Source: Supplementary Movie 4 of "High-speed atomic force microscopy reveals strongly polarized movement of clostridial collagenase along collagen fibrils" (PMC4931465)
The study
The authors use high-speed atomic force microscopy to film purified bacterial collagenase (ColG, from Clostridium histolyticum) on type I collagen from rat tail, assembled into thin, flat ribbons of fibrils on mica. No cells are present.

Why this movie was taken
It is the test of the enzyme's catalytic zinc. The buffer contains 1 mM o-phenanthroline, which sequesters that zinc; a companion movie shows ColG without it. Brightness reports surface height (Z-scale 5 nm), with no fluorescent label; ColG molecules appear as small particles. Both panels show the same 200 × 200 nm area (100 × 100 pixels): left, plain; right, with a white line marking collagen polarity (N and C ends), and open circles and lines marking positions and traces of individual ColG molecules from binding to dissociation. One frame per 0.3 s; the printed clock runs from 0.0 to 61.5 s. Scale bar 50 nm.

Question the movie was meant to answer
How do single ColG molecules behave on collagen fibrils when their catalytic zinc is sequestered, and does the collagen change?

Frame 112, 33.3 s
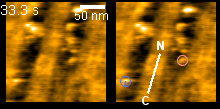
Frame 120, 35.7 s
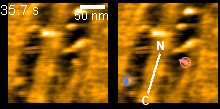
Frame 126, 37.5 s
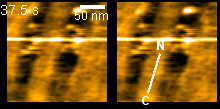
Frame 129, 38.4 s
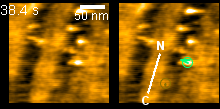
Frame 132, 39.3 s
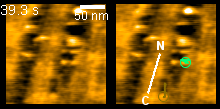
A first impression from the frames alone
An unmarked tall particle may travel about 60 nm toward C without catalytic zinc. Seen: a tall unmarked particle lies near N in the left groove at 33.3-35.1 s, on the neighbouring ridge at 35.7 s, clearly nearer C at 36.6 s, and a tall particle lies nearer C again at 41.7-42.3 s. Measured by eye against the persistent tall object at the N end of the right groove, the axial change is roughly 60 nm in about 9 s. A ColG is then marked in this region at 44.1 s. Inference: if this is one ColG, the shift is as long as the marked runs in the companion movie, and it is missing from the traced set on which 'no directed travel' rests. Other particles nearby make a swap of identities quite possible.

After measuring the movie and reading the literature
Unmarked particle hops both ways; identity often lost
With the enzyme's zinc sequestered, an untraced tall particle is seen 45-66 nm closer to the collagen C end after 9 s, but this one event includes a reversal and two points where particles cannot be told apart, and hops in the same groove go both ways, so it does not show one enzyme travelling toward C.

The question was whether one ColG, without its catalytic zinc, slides about 60 nm toward the collagen C end. Two limits come first: particles here carry no label, so identity through a crossing cannot be tested, and no other movie contains the chelator.

The start and end positions are real. With residual drift under 1 px and a static neighbour that jitters by 2.5 nm, a tall unmarked spot near N is followed nine seconds later by a tall spot 45-66 nm closer to C. The larger figure assumes the N particle itself moved; the smaller assumes particles kept their order.

The path between is not a run. At frames 121-122 only two candidates are found where three are expected; then a tall one is at 28 nm and a dim one at 9. At 127-129 the front position is empty and particles are bunched at 3-8 nm. The front spot then reappears at 32 nm and steps to 52. So one event contains two losses of identity and a reversal. The ColG marked at 44.1 s is a different particle, visible at the same time.

Across the whole groove, steps that can be linked without a second candidate have no C-ward lean: mean -0.5 to -1.7 nm in 28-43 steps. Of 15 marked molecules, 4 ended C-ward, 10 N-ward and 1 unchanged; that N-ward lean is not significant (p=0.18). In a second episode a tall spot leaves 55 nm, a dim one is seen at 29, a tall one rests at 18 for four frames, then returns to 52. The return is well linked; the N-ward leg has two candidates in one frame, so I treat it as probable.

The paper then explains most of this. It reports no unidirectional sliding for apo-ColG, plots short trajectories of both signs from this very movie, and gives D = 37 nm2/s. Unconfined diffusion at that value reaches 45 nm in some 9 s window of such a film with probability 0.88, and 60 nm with 0.46. Against a simple reading, marked molecules here are confined to 27 nm or less, and the two hand-linked series fit neither that D nor each other. Inactive MT1-MMP also diffuses on collagen without flow.

What is left is two episodes in one groove that exceed the plotted apo range. Whether they are ColG, and whether the tip helped move them, is untested. They do not contradict the claim that zinc-depleted ColG lacks direction.

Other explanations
(1) Swap of identity: one particle stops and a neighbour continues. FOR: a candidate is missing at 121-122, and particles are bunched at 127-129; linking does not give one track. AGAINST: the tall spot alone can be followed -11, 2, 12, 28, 36. About 50% as part of this event; compatible with the best explanation.
(2) One zinc-depleted ColG travelling directionally toward C. AGAINST: reversal in the event, no C-ward lean in unique links, marked tracks 4 C-ward, 10 N-ward, 1 unchanged of 15 (mean -3.8, SD 9.3 nm, sign test p=0.18). That is a non-significant lean toward N, not toward C. About 3%.
(3) Tip pushing along the slow-scan axis. C is down-image here and N is down-image in Movie 3, so the long runs named in each go down-image. AGAINST: a jump up-image at 185-187, though its link is not certain. Scan direction is not stated, so untested. About 10% as main cause.
(4) Collagen-derived globular particles, reported without enzyme. D = 8.08 nm2/s in TKC (tabulated in the mica columns), too slow: 45 nm in a given 9 s window has probability under 0.01 at MSD = 2Dt. About 10% for the mobile particle; more plausible for the static one.
(5) Stage drift: excluded.

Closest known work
PMC4931465 (opened; source): undirected motion and D of zinc-depleted ColG on collagen. Differs: these unmarked particles are not traced. Left as new: at most 2 unlabelled excursions, one with lost identity.
PMC3164694 (opened by passages): catalytically inactive MT1-MMP diffuses on collagen without directional flow. Same principle; different enzyme, fluorescence, far faster diffusion.
PMC7496922 (not opened, abstract only): HS-AFM tip can disturb bound molecules; different system.

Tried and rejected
Drift. Automatic linking: no single track through 112-142, and many flagged links. Rank-by-order series: shoulder peaks on the ridge enter the count. Unique-candidate links: only 28-43 steps, and the clean runs change with the height cut; the run through 185-188 is not continuous at any of the three cuts. No diffusion fit to hand-linked series, which disagree with each other. Movie 3 marked-run extraction mixed background colours with tracks, so the pooled list was not used; a clear green run was +61 nm toward N and a blue one -31 nm. Movies 5 and 7 were viewed only, not measured. Right groove: kymograph viewed, no long C-ward run seen, not counted.

